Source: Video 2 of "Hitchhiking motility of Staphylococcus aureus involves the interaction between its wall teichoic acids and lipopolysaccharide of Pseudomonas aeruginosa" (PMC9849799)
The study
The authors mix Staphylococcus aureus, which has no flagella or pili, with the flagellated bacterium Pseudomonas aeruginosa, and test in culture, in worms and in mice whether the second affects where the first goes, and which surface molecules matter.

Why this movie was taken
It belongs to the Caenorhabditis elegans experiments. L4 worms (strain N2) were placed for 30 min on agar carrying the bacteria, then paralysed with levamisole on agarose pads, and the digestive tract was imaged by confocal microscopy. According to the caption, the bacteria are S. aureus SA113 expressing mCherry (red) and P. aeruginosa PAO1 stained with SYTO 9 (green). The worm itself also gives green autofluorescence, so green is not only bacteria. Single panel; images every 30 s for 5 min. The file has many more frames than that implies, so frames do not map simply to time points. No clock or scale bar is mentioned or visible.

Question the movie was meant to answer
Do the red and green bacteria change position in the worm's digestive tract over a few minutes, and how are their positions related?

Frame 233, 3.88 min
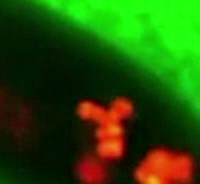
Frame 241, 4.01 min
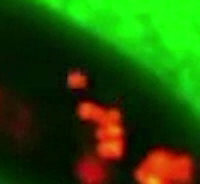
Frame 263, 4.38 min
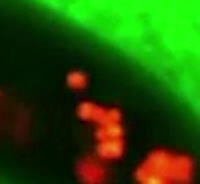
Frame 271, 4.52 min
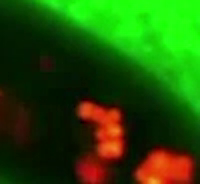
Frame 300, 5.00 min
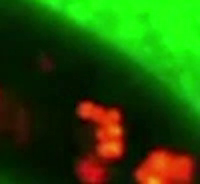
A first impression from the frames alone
The separated S. aureus body moves in two steps that run nearly parallel to the tissue edge. Frames: the arm's end is present at 3.88 min. A body of similar size lies beyond the opposite tip at 4.01 min, and a faint spot lies farther out at 4.52 min. By eye, both displacements point the same way and run almost parallel to the neighbouring tissue border, while all other structures hold still. Notes 18 and 19 recorded the alignment of the two steps but not their alignment with the tissue edge. Inference: if these are one object, weak flow along the lumen or wall, or movement confined along it, gains weight over free Brownian motion in all directions. A push by P. aeruginosa would have no obvious reason to follow the wall. The limits are two steps, unproven identity, and loss of focus at the second step.

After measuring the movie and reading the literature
Loose bacterium's two jumps follow the tissue edge
In one event in one worm, a round S. aureus body left a cluster and reappeared twice along a line nearly parallel to the nearby tissue edge, but two jumps 30 seconds apart cannot tell slow drift along the edge from random wandering.

A small branched cluster of red S. aureus sits in a dark space beside bright green worm tissue. The movie has ten real images, 30 s apart. In the ninth, the end of one arm is gone and a round red body stands beyond the opposite tip. In the tenth that body is gone and a faint spot lies farther out. This is one event in one worm.

The reported geometry is real. The two displacements are 54 and 35 px at 30.2 and 28.1 degrees, same sense. The tissue edge runs at 37-38 degrees by the arm and 28-30 degrees farther on at most brightness levels, and the body keeps 22-26 px from the dimmest edge contour. The red signal lost from the arm equals that gained by the body within 1%, so the first step is very probably one object. The second is less secure: the spot is five times dimmer but no wider, while the cluster changes only 1-2%. If it is the same body, it moved in depth too. Other structures are not all still: the arm had swung a minute earlier, and a lower blob and the green edge change slowly.

What does alignment mean? A 1 um sphere in water diffuses far enough in 30 s, so step length needs no push or flow. I first thought the narrow gap alone would line up the steps, and an idealised channel gave up to 16%. The test with the movie's own outlines went against that: random wandering matches only 1-3% of the time. This gives drift along the edge more weight, as the first reader proposed. But the edge was chosen after looking, the pixel size is assumed, and there are two steps at most. Passive wandering with some luck stays slightly ahead of drift (about 45% against 30%); neither is shown.

Flow along the worm gut is known, though normally in rhythmic bouts; these worms were paralysed. No clear green partner accompanies the body: a search found nothing at the second position and only a rim value slightly above control at the first. A dim or hidden swimmer cannot be excluded, and a swimmer could also follow a wall.

The other movie has no tissue edge, so repetition is untestable. The paper claims joint movement and plots total distance over one hour; it does not describe this detachment or any direction relative to tissue. Overall: a correct observation with a thin interpretation. Many shed cells and inert beads, imaged fast in 3D, would decide.

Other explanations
1. Slow drift along the lumen or wall (leak, residual gut movement, pad fluid), about 30%. For: same sense, within about 1-8 deg of the tangent, nearly constant wall distance; wandering rarely gives this (1-3%). Against: no second free tracer shows it; tissue registration is still. Worm gut flow is described as about 5 s reciprocating events every 45 s, and these worms were on levamisole.
2. B is a different or newly focused cell, leaving one step only, about 18%. For: B is fivefold dimmer without being wider, while the cluster changed 1-2%, so a whole-field focus jump does not explain it. Against: A vanishes in the same image in which B appears. If B is the same body it moved in depth too, so the true second step was not purely in the plane. Green cannot decide: A's own dim rim shows no green excess either.
3. Carried or pushed by P. aeruginosa, about 5%. Search for new green within 11-26 px of the body: at B the maximum gain is 7.6 against 8.2 in control areas. At A it is 17.6 against 13.2, slightly above control, but on the body's own rim (11 px from its centre), so leakage of its own signal is likely. A bright injected rod (peak 47.5) was recovered at 45.2 and 36.9; dimmer, unstained or out-of-plane rods, or one overlapping the body, cannot be excluded. A swimmer can also follow a wall, so the first reader's argument that a push has no reason to follow it is weak.
4. Registration drift or codec artefact, under 2%.

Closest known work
Nearest opened: PMC9492717 (passages): worm gut contents and particles are carried along the lumen by flow; same idea of transport along the gut, but fast reciprocating flow during defecation. What is left as new is only a single shed coccus followed for two steps beside the tissue edge in a paralysed worm.
PMC8304684 (passages opened): bacteria and 1 um beads in the worm gut shift cyclically with peristalsis; similar tracer size, but whole-gut motion and no direction relative to the wall in the passages read.
PMC9849799 (source, opened): same movie and claim of S. aureus moving with P. aeruginosa; does not report the detachment or its alignment.
PMC8397704 (abstract only): spores hitchhike on motile bacteria; different mechanism.
PMC3896385 (abstract only): correlated colloid diffusion near an interface differs along and across; a general analogy only.

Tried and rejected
Gap geometry as the full cause of alignment: rejected by the simulation with real outlines (1-3%), against the kinder idealised channel. Field drift: green shift 0.05 px or less. Compression or splice: A and B appear abruptly at real image boundaries and stay fixed. Whole-field focus jump for B: cluster changes only 1-2%. Green-to-red ratio as identity test for B: not diagnostic. Lower blob as a defocus control: fits unstable, not used. Green partner search: nothing at B, a rim value slightly above control at A. Directional persistence in Video_1: none, but no wall there. Nine literature searches found no measurement of single shed cocci against the worm gut wall.

